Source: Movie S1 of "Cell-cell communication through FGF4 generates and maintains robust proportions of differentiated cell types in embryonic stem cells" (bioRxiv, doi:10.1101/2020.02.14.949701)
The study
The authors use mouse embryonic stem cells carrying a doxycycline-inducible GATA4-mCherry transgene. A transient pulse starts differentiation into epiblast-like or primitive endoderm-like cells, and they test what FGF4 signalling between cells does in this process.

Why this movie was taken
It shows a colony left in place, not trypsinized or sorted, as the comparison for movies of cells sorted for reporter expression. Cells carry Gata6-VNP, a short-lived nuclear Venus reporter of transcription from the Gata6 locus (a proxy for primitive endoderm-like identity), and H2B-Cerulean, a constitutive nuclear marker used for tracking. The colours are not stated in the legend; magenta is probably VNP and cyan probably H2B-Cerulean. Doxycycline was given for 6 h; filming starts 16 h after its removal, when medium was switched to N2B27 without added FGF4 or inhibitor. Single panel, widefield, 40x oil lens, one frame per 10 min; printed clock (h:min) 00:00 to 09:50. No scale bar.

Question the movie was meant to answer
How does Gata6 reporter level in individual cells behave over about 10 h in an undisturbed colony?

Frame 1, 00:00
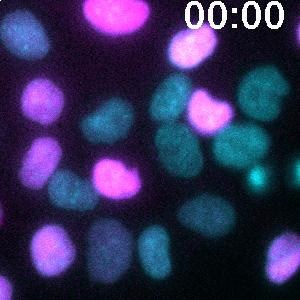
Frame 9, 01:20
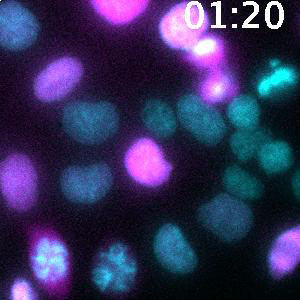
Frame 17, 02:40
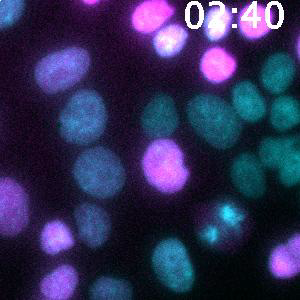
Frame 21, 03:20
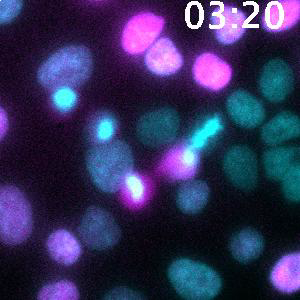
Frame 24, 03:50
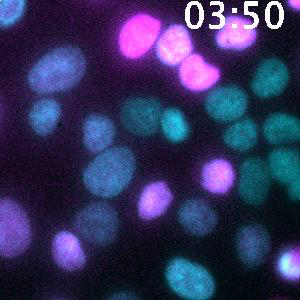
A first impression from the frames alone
VNP relative to H2B-Cerulean tends to sag in large pre-mitotic nuclei and climb in small newborn ones, suggesting a cell-cycle sawtooth under the apparent state drift. Seen: the central cell pales from 00:00 to 03:00 as its nucleus enlarges, and its daughters reach the display maximum by about 04:50. The large lower-side nucleus is moderate until its 06:20 metaphase, and its daughters become more VNP-dominated by 07:40. The upper cell falls for hours, divides after 06:20, and both daughters climb. The column cell's daughters gain VNP after 03:20, although their mother was already rising. Established: partition halves a short-lived and a stable protein alike, but the short-lived one recovers toward its own synthesis rate faster, while H2B accumulates around S phase and concentration depends on nuclear volume. Inference: some changes read as Gata6 gain or loss may be cell-cycle phase, gene dosage or dilution, or Gata6 may really be transcribed more in early interphase. The older high cell that regains VNP just before its 09:50 metaphase is an exception.

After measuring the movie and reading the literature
Some newborn nuclei refill with Gata6 reporter
In 5 of 8 dividing stem-cell families, the short-lived Gata6 reporter climbed against a stable histone marker in the two hours after division, mostly as expected of a short-lived protein refilling, while average reporter brightness showed no common change.

What cannot be settled comes first. Without a constitutive copy of this reporter, nascent RNA or raw stacks, these movies cannot say why reporter level changes after division.

When a cell divides, both a short-lived reporter and a lasting histone marker are shared between daughters. The short-lived one should return quickly toward its own balance, while the histone waits for S phase. The first reader suspected this rhythm in Movie S1, and the pixels support part of it.

After division, VNP/H2B rose at least 1.25-fold in 9 of 12 daughters, 5 of 8 families; three families hardly climbed. Median VNP total rose 1.59-fold with H2B flat at 1.01; non-dividing nuclei gave 0.97, but from only four tracks. Whole-cell VNP reached 1.3 in 8 of 12, so re-import is not the whole answer. One rising family is clipped and another later shrinks; without them it is 3 of 6. VNP has a 1.8 h half-life in ES cells, from which I calculate 1.31-fold refilling; 8 daughters exceed this and 4 fall short.

Before division the ratio fell in 4 of 6 measurable mothers, but VNP total fell more than 5% in only one. Histone accumulation makes most of the sag, and two mothers gain VNP even relative to histone. The upper cell's large loss is real and ends three hours before it divides. Some listed examples fail: the column daughters shrink and one becomes pyknotic.

The authors plotted mean intensity at the nuclear centre. Newborn nuclei swell as they refill, so mean VNP shows no common direction: 0.67 to 1.44, median about 1.03. Figure 5C is neither aligned to division nor expressed as a ratio. A ratio, or the colour of the merge, would mislead more easily than their traces.

The other movies are mixed. In S3 one of two families rises and the comparison is not significant; in S2 controls rise too. With MEK inhibitor, non-dividing nuclei fell to 0.54 while all seven newborns kept more (median 1.13), yet only two sisters of one family truly rose, and less so with another background method. A post-mitotic burst is known genome-wide in mouse ES cells; slower decay, re-import or stored message fit too. This is a lead from four families.

Verdict: a post-mitotic ratio climb in most, not all, counted families, probably ordinary reporter refilling; a new case of a known kind. A Gata6-specific pulse is untested.

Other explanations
1. Burst of reporter transcription or translation on leaving mitosis. For: 8 of 12 main daughters exceed 1.31; in S4 non-dividing nuclei fall to 0.54 in VNP total, close to pure decay at 1.8 h (0.58, my calculation), while newborns stay at a median 1.13. Against: net rise in 1 of 4 S4 families; 4 of 12 main daughters below 1.31; no transcript data. About 30% as a contributor, not exclusive.
2. Nuclear re-import of VNP spread through the mitotic cell. For: early minutes; in S4 the median whole-cell fold is only 1.03. Against: whole-cell VNP reached 1.3 in 8 of 12 main daughters. About 20% as main cause.
3. Slower VNP decay in G1. Could explain the S4 plateaus; cannot alone give a net whole-cell rise. About 15%.
4. Volume, focus, background. H2B in the same masks is flat and background local in main; but in S4 family P14 H2B also rose 1.17-1.29, so measurement drift is present there. Under 10% for the main ratio climb.
5. Real state change: cell C before division, family B decline, long rise in E.
6. Clipping: family A and upper high cells.
7. Condensation of dying cells: part of the column-daughter brightening.

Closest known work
Nearest opened for the ordinary reading: PMC3602340 (passages), Nanog-VNP ES line; same reporter protein, half-life 1.8 h; passages seen show no division-aligned trace.
Nearest opened for the burst reading: PMC9827546 (passages), rapid genome-wide transcriptional bursting in post-mitotic mouse ES cells; differs in using synchronised bulk pre-mRNA; the term Gata6 gave no passage.
PMC9417417 (opened at passages): time-lapse of a Hhex endoderm reporter with cell cycle length; stable H2B-mCherry, different question.
Hsiung et al. 2016 (PMC4926865, not opened; reference): hyperactive state at mitosis-G1.
PMC4619391 (not opened; search): Gata6 H2B-Venus allele, stable.
Left as new: only the division-aligned Gata6-VNP measurement, and the lead that S4 newborns keep VNP when non-dividing nuclei lose it.

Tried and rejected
Automatic division finding missed families in S2 and S3; these were curated from frames. The first control set gave none in the main movie and was relaxed; the strict S4 set had agreed (ratio 0.57). With global background, main whole-cell folds were lower (0.98-1.60) and S4 whole-cell folds were 0.88-1.27. Rejected: sag of VNP total as a rule (falls over 5% in 1 of 6 mothers); column-daughter brightening as pure regulation; amplitude of the clipped central family. Withdrawn from my draft: that there is no pre-mitotic sag (the ratio falls in 4 of 6), and mother D's enlargement since frame 22 (edge-cut then). Left out: near-background S4 divisions. All tool calls are used, so no further test could be run.

